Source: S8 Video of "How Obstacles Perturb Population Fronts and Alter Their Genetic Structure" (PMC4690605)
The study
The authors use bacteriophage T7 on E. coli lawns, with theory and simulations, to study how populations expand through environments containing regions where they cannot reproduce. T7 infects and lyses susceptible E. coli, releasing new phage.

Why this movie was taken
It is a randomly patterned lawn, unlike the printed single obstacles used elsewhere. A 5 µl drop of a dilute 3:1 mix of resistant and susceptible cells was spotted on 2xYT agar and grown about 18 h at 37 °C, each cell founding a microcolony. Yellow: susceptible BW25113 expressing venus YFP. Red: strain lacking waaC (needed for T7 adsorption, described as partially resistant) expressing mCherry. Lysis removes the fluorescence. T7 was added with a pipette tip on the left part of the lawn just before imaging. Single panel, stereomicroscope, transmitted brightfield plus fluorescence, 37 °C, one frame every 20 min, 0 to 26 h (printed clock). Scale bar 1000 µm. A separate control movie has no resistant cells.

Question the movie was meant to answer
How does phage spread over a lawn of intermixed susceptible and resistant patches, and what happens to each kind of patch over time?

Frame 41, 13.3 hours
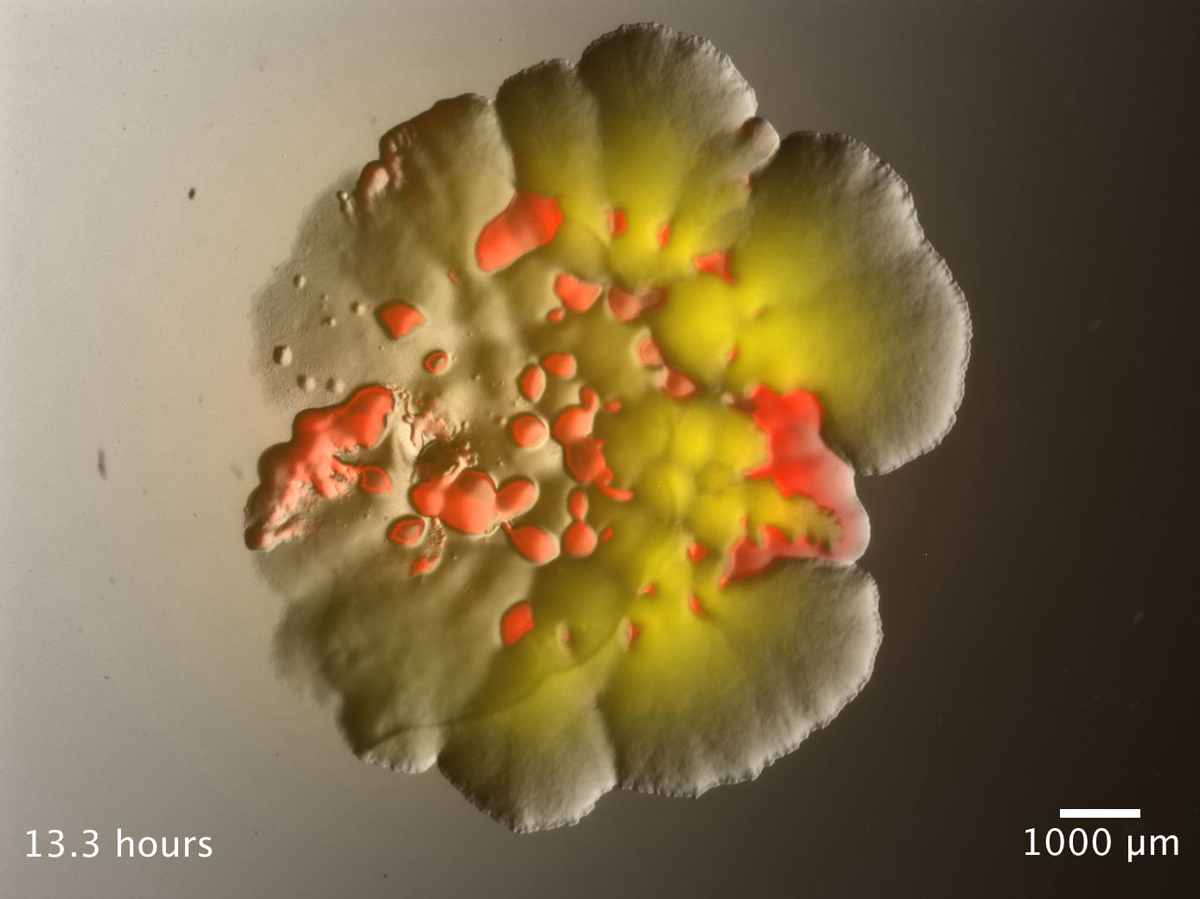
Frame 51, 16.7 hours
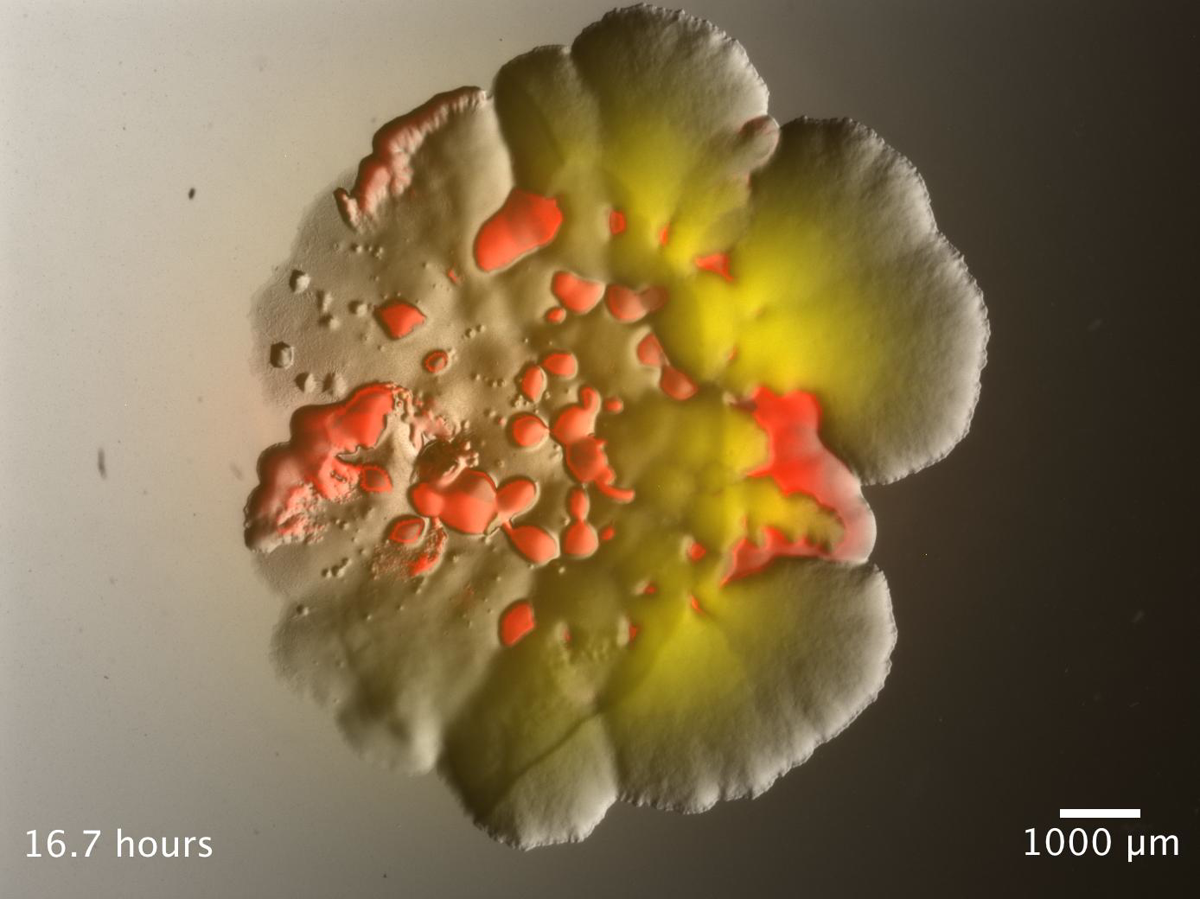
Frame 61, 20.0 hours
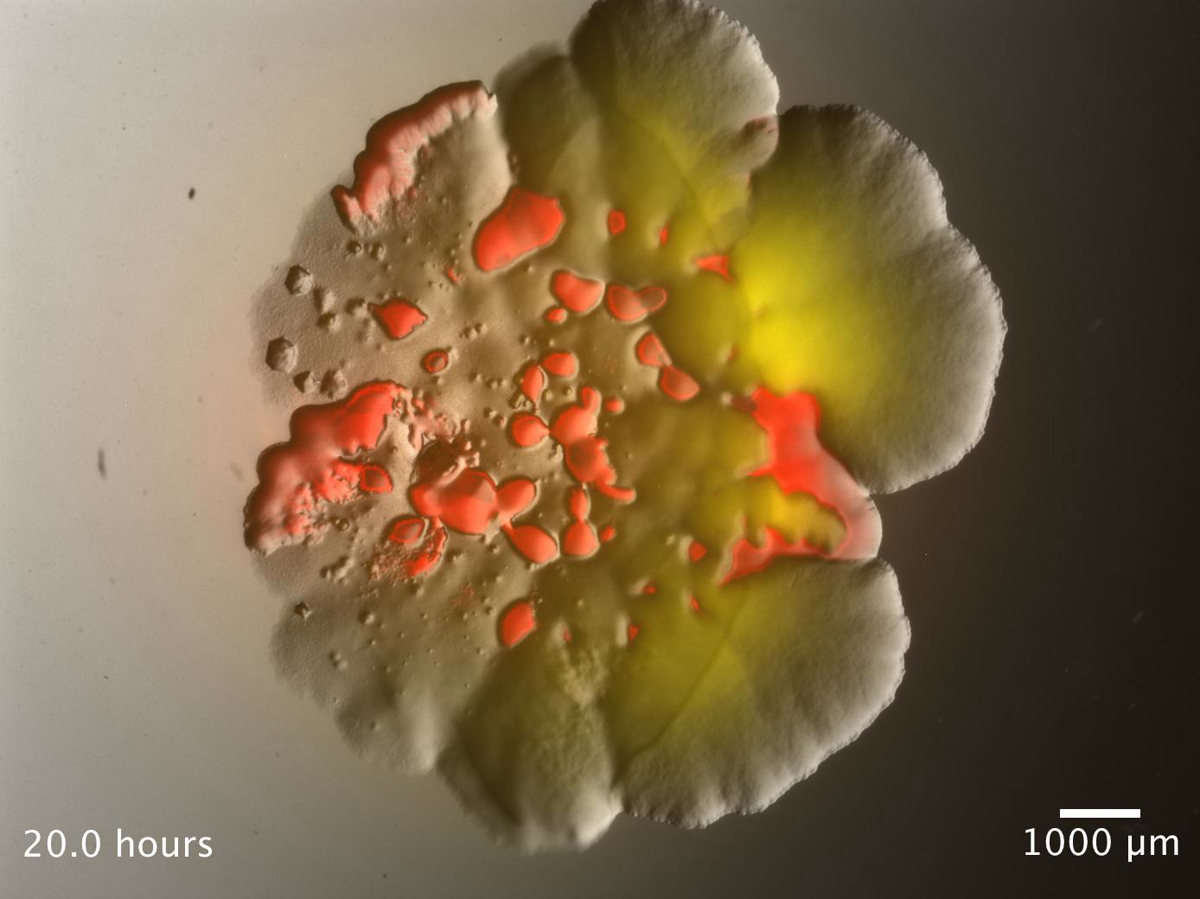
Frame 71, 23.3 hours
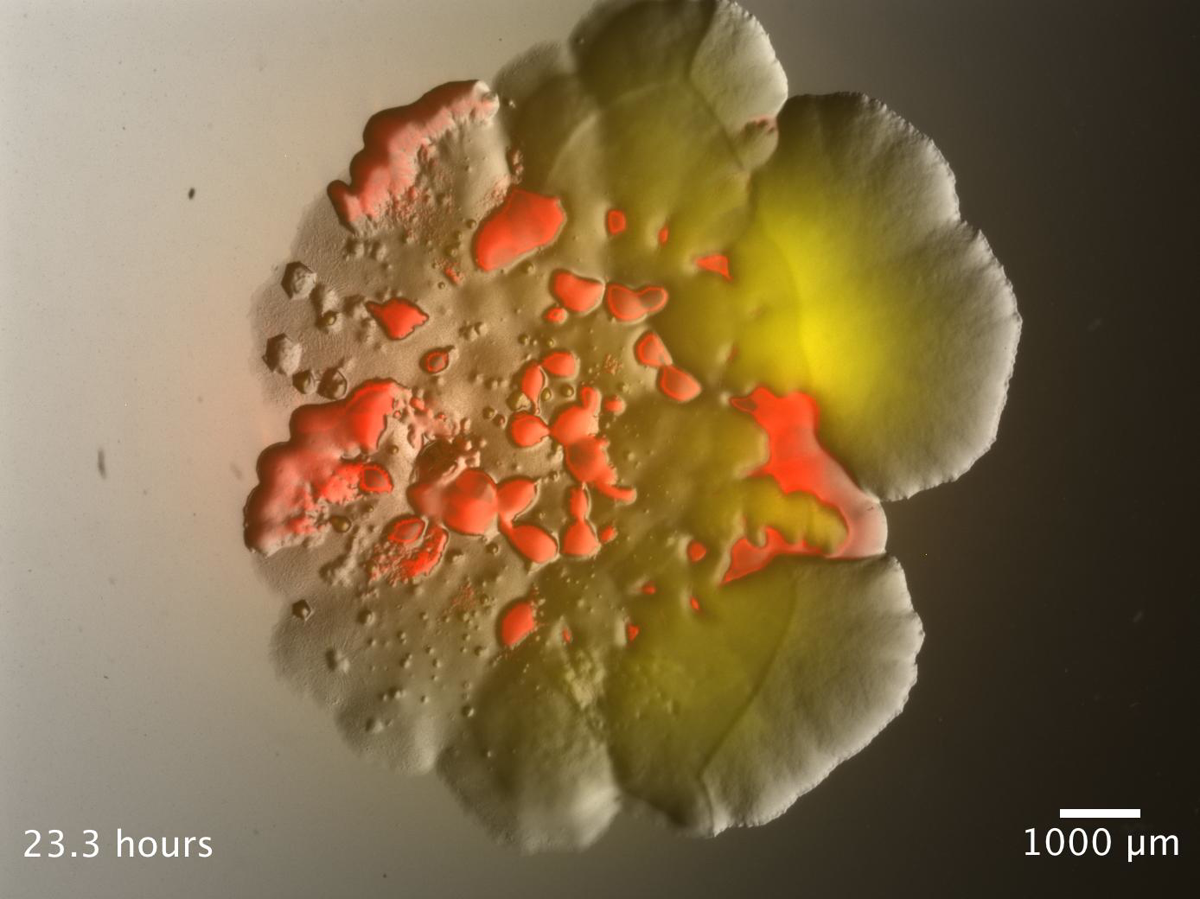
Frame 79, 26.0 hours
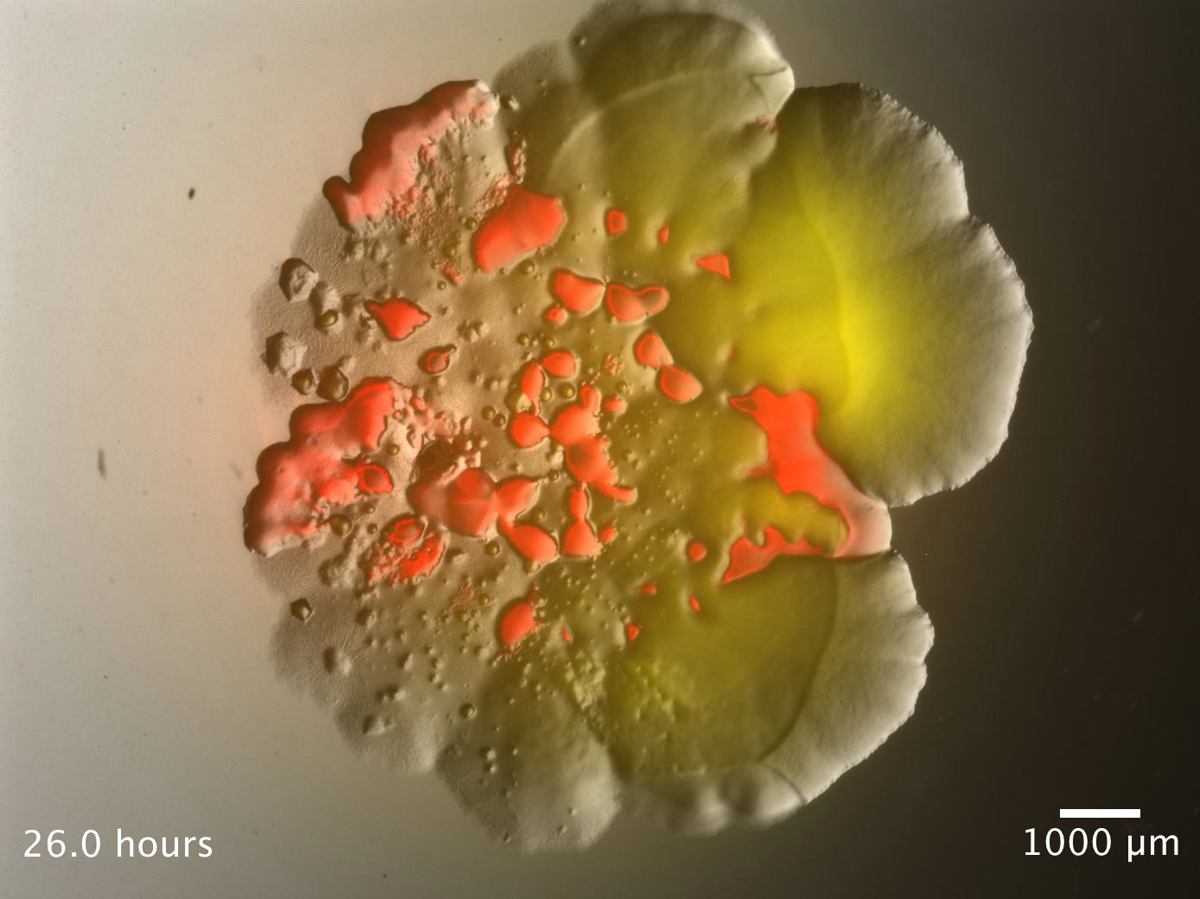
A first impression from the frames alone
A dense cluster of beads appears on one founder dome within a few hours of the lysis front. Seen: the front crosses this dome at about 11.5 to 13 h. By about 14.7 to 15.3 h its surface is pebbled with closely packed small beads. The cluster persists and becomes clearer to 26 h, while neighbouring lysed domes carry scattered beads that mostly appear later. Established: a single surviving cell needs many divisions to make a bead visible at this magnification, which should take many hours. Inference: this dome may have held an early-arising T7-resistant clone, a Luria-Delbruck jackpot inherited by much of one founder microcolony. The beads would then start from groups of resistant cells and not from single cells. Alternatives are collapse or buckling of lysed biomass, or slow, heterogeneous lysis that leaves clumps. The notes treat all beads as scattered rare mutants and do not consider clustering by founder lineage.

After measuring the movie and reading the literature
Crowded lumps follow the phage front in one wedge
One small wedge of a virus-killed bacterial lawn turns lumpy sooner and more strongly than most of the lawn killed at about the same time, but the pictures cannot tell surviving bacteria from unevenly dissolved ones, and a hidden founder-wide resistant family is not supported.

The deciding tests, whether the lumps are alive, resistant and share a mutation, cannot be run on a movie. The test that could be run on the main argument, whether the wedge is unusually quick, came out against it. Using one uniform onset test, 112 of 298 scored tiles in this movie and 93 of 202 in the control become patterned within 3.5 hours of the front, and nearly all late-reached scored tiles do. Speed alone is no sign of a jackpot.

What remains is real but small. In one wedge squeezed between two lower lobes, strong texture develops early: 7 of 13 tiles gain marked contrast within 4.3 hours, against 4 of 175 other tiles reached at 12-18 hours, and 1 of 303 in the control. The tiles overlap, so this is one patch, not thirteen events. The reader's timing needs correcting. The front passes from 13.3 to 15 hours; an upper pebbled band follows by about 15.7-17 hours and the crowded core by about 17-18 hours. The texture is not confined to one dome: tiles below the wedge are textured too. Four of the ten tiles listed for the wedge also matched their later pattern before the front, apparently along the seam, although the region as a whole did not.

The growth record is mixed. The upper band, the first to appear, gains nothing afterwards, while the scored inner-dome tiles with later onset gain 2.6- to 5.7-fold over the same window. That suits clumps left by uneven lysis. The core does keep gaining to the end, which suits live cells.

The source figure adds a rival that the composite movie half hides. S13 Fig shows filaments of the red strain at the wedge tip, where the core later forms. A streaked lobe elsewhere produced dense red beads. The wedge tip did not redden as that lobe did, so red cells may contribute without being shown to be the cause.

I put uneven lysis first at 45%, a pre-existing resistant yellow lineage at 25%, buried red cells at 22%. A resistant clone filling much of one founder dome is about 8%.

The passages I read in the source paper do not report the lumps. The proposed idea is known: pre-existing T7-resistant clones in biofilms, and trapped mutants released when colonies are killed. What is new is only where and when one textured patch appeared. Picking beads from the wedge and elsewhere, re-testing with T7 and sequencing LPS genes would settle it.

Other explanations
1. Pre-existing T7-resistant YFP lineage (jackpot, bubble or sector), 25%; the narrower claim that it was inherited by much of one founder dome, about 8%. For: confined patch; core contrast grows; beads of about 60-120 um would be too large to grow from one cell in 2-3 h (inference). Against: short lags are common (112/298 and 93/202); the upper band does not grow; texture spills below the wedge and onto its flank; no founder boundary was segmented. Needed tests: pick, re-challenge and sequence beads; cannot be run on images.
2. Buried filaments of the engineered red strain, 22%. For: fluorescence-only S13 Fig shows red filaments at the wedge tip, near x 570-597, y 670-700, where the core forms; pink streaks are in the movie before the front; a streaked upper-left lobe later gave dense red beads; matched strong early contrast is nearly absent in the red-free control (1/303). Against: upper-left streaks redden (0.135 to 0.211; 0.061 to 0.253) but the wedge tip does not (0.080 to 0.080, peak 0.093); no red is visible under the upper band.
3. Purely an image artefact (drift, compression, focus), about 5%: drift is settled by frame 11 and the change is local.

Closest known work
Nearest: PMC3564114 (opened, passages). T7-treated E. coli biofilms: resistant share about 0.05% to over 28% between replicates, likely from clonal enrichment of pre-existing resistant mutants, as in Luria-Delbruck. Same phage, species and proposed idea; bulk counts, no positions.
PMC5059437 (opened, passages): jackpot clones in expanding colonies form sectors and trapped bubbles, released when a drug kills the wild type. Same geometry; antibiotic, not phage.
PMC7311319 (opened, passages): T7-resistant cells fill space cleared by T7, and resistant clusters shield susceptible cells; engineered mutant, flow chambers.
PMC12173482 (search abstract only): theory of released clones in disordered environments.
Left as new: only the position and timing of one textured wedge behind a T7 front; its cause is untested.

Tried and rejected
My first draft leaned on a lag of 2-3.5 h being exceptional; the uniform test went against it and it is withdrawn. The draft also compared control patches with an ordinary control area whose 'line frame 51' was wrong: the front-line search started after the front had passed (fluorescence fall puts nearby arrival at about 10.8 h). Its '95th-99th percentile' ranking used a score that also rewarded smooth static seams; replaced by the matched count in a check. A check bead detector used a wrong mask; discarded. A check thresholds mixed in pre-front roughness. Neighbour similarity of bead lags (0.37 main, 0.31 control) also follows lawn age and lobes, so is no evidence for clones. Yellow recovery is no viability test: a nearly bead-free lysed area also recovers, 50 to 55, against wedge core 61 to 72. Founder domes were not segmented.

